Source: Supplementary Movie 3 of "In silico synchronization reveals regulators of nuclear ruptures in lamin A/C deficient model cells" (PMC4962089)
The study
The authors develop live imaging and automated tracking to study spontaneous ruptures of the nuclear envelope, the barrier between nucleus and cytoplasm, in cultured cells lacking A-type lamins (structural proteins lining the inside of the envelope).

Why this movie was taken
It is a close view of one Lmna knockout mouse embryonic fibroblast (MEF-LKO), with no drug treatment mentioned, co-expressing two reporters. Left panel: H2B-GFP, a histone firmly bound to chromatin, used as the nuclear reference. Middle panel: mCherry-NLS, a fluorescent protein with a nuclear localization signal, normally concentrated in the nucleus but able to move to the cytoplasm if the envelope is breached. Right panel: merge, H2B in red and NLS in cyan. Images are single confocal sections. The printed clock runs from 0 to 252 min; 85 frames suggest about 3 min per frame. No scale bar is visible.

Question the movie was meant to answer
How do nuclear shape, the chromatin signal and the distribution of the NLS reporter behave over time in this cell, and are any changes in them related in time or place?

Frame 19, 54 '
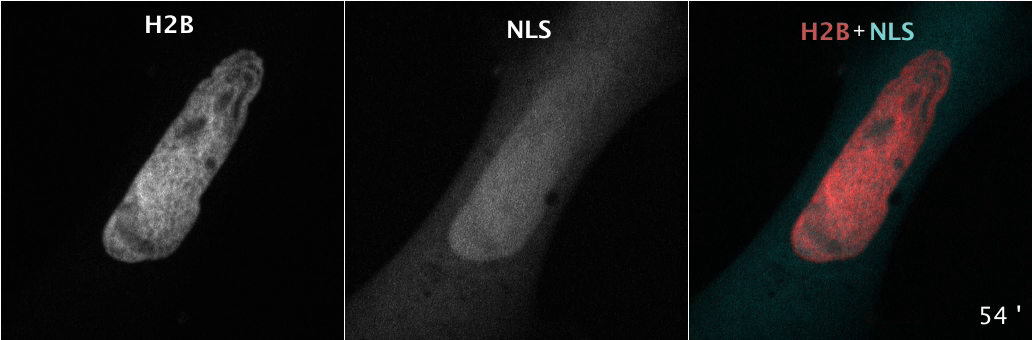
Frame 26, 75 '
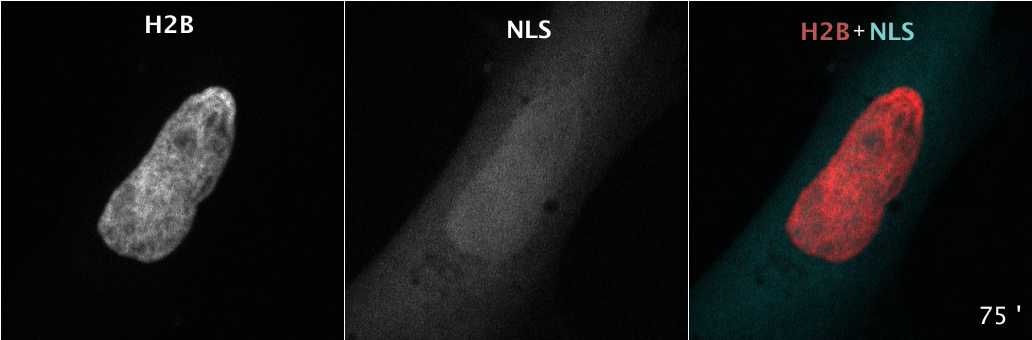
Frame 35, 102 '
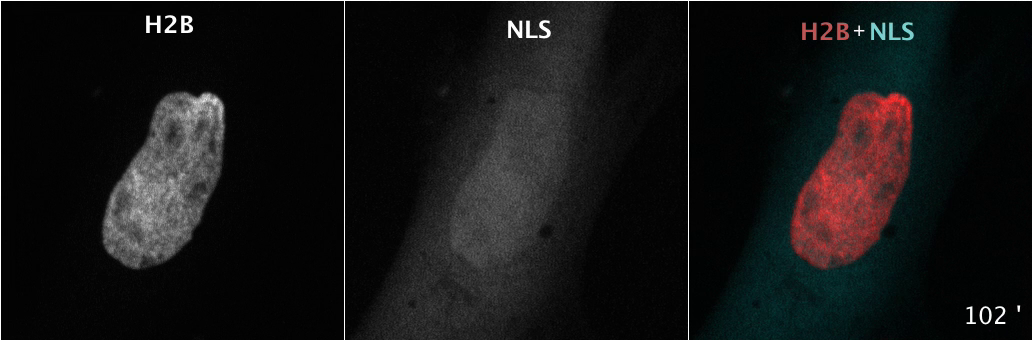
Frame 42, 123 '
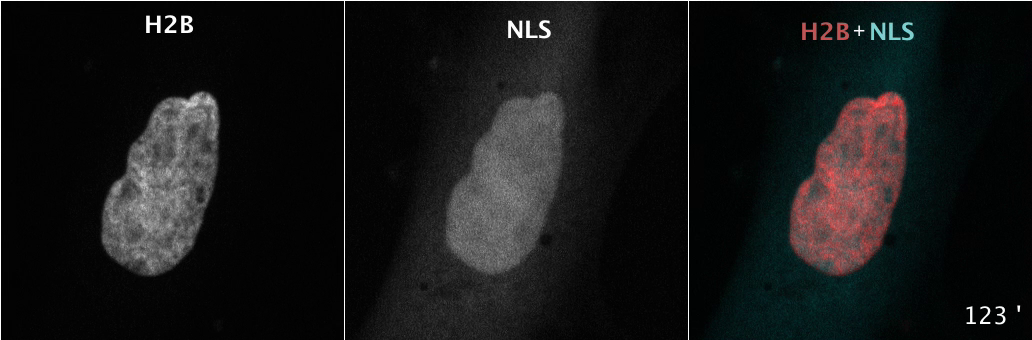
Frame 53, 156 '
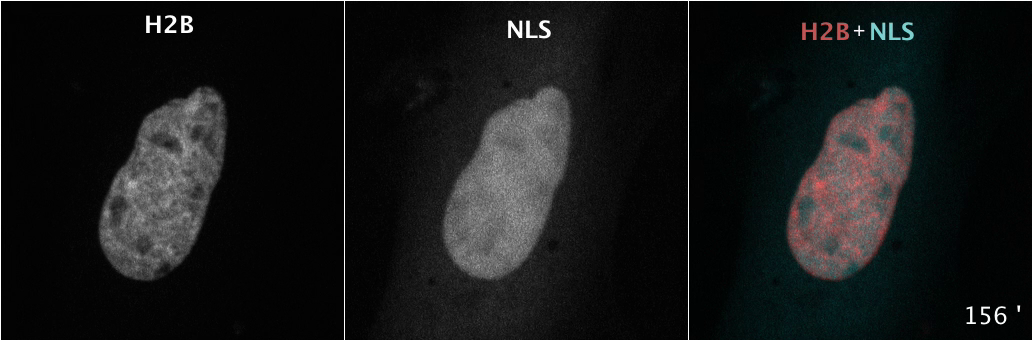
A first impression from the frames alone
A dense chromatin cap at the wound persists well past recovery of the barrier and then disperses. Seen: tip H2B rises from about half to above the mid-nuclear level by 66 min. It stays dense while NLS recovers from 105 min, remains bright until about 138 and falls to about 0.9 by 156 min. Known from other work: BAF binds exposed DNA at ruptures, and divalent ions compact chromatin. Inference: the cap could be a crosslinked scar that helps seal the site, or passive recoil undone as the nucleus refills. The delay after resealing points to slow release or to swelling as the trigger.

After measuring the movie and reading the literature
Rupture-site chromatin stays dense, then loosens
In one lamin-deficient cell whose nucleus burst at one end, the DNA at that end became a dense cap that lasted until after the nucleus began to refill, and then loosened over roughly an hour; why it loosened is untested.

What is missing comes first: no actin, BAF, ion or import test exists here, imaging is one plane, and the full sequence was measured in 1 cell and 1 rupture. In the other movies 0 of 4 ruptures with H2B in view gave a clear cap; the supplement's stills add one HT-LKO cell, after its first of two ruptures.

In this cell the observation holds. The end that bursts is already chromatin-poor: tip H2B falls to 0.35 of the mid-nuclear level by 51 min. After rupture between 51 and 54 min the end retracts, a dark void closes and a bright rim appears. Tip H2B reaches 1.43 by 72 min and holds 1.42 (SD 0.03) to 108 min, while the opposite end stays at 0.63-0.91. It is 1.17 at 138, 0.81 at 156, and 0.59 late, the starting level. Some of the fourfold rise reflects retraction bringing other material into an edge-fixed window.

NLS recovery starts at about 94-105 min; the cap starts to fade at 103-123 min, depending on metric and window. The first reader's lag is thus real but modest, 10-30 min at onset; by half-way the two coincide, and the cap later finishes first.

Two regional sums suggest packing and unpacking of the same chromatin. H2B beyond one landmark changes by no more than about 6% from 51 to 81 min as its area shrinks by a third. Beyond a second it stays at 128-147k from 105 to 147 min as area grows 35%, against about 10% for the nucleus. These sums are imperfect: the first dips about 17% at 90 min and is later lost, the second was hand-seeded and drifts, and both enclose more than the cap. Folding is less likely, since tip NLS changes only 1.13-fold, but it is not excluded.

Recoil followed by refilling is my best fit, about 60%, and is inferred. Nuclear area grows from about 80 min without cap loss, and the lag leaves room for a slowly released scar.

The core is published: the source paper describes temporary H2B condensation in this cell (Fig. 3). Its montage skips 01:30-03:00, when the barrier recovers and the cap disperses. That interval's timing is the small addition; related bleb work and a compaction-barrier proposal exist.

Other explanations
Contributions may overlap.
1. Folding, rotation or focus. About 15% as main cause. Against: near-constant H2B beyond the landmark to 81 min; tip/mid NLS changes only 0.77 to 0.87. For: single plane; the tip bends and notches; the 17% dip at 84-96 min; total H2B flicker; the authors concede Z-torsion.
2. Compacted or crosslinked scar (BAF or other), slowly released. About 30% as contributor. For: flat plateau despite early swelling, and a 10-30 min lag. Compaction by BANF1 is proposed as a barrier. Against: no marker here; absence of A-type lamins affects BAF accumulation. Not excluded.
3. Ions or cytosol compacting exposed chromatin. About 20% as contributor. For: cap and leak largely overlap. Against: NLS is lost throughout the nucleus within one to two frames, yet only one end brightens. Untested.
4. Cytoskeletal compression, later relaxed. About 25% as contributor. Compressive actin at ruptures is known. Untested.
5. Scaling, bleaching or saturation. Under 3%.

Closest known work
Nearest opened: PMC4962089 (source). Same cell and same temporary condensation. Left as new: the cap's timing against NLS recovery and the roughly conserved regional H2B, in one cell.
PMC13761373 (opened): cites the source for bleb reabsorption by chromatin compaction; passages read give no density time course across resealing.
PMC13750403 (opened): H2B lower than NLS in blebs, including non-rupturing ones; matches the chromatin-poor tip; measured at least 4 min before rupture, so no post-rupture cap.
PMC13618999 (opened): review proposing BANF1-driven compaction as a barrier.
PMC9617480 (opened): laser ruptures in MEFs give decondensed DNA protrusions, the opposite outcome.
PMC8657813 (opened): actin compression and BROX in repair.
PMC12583611 (opened): nuclear actin limits chromatin leakage; no cap in passages read.
PMC11883270 (abstract only): bleb DNA density about half the body.
PMC8078722 and PMC5057722: tried, not in the open collection, so prior description there is not excluded.

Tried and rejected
That brightness is unchanged until 138 min: rejected; it has fallen from 1.42 to 1.17 by then. My earlier claim that the delay is negligible: withdrawn; onset lags by about 10-30 min. Histone gain as the main source of the cap: disfavoured by near-constant regional H2B to 81 min. Bleaching or saturation: rejected. Overall swelling as sole trigger: disfavoured, since area rises from about 80 min with the cap flat. First landmark after 111 min: track lost, discarded; its 84-96 min dip is kept as adverse evidence. S1 as replicate: index not rupture-specific. Leak-phase NLS flicker versus tip density: -0.32, inconclusive.

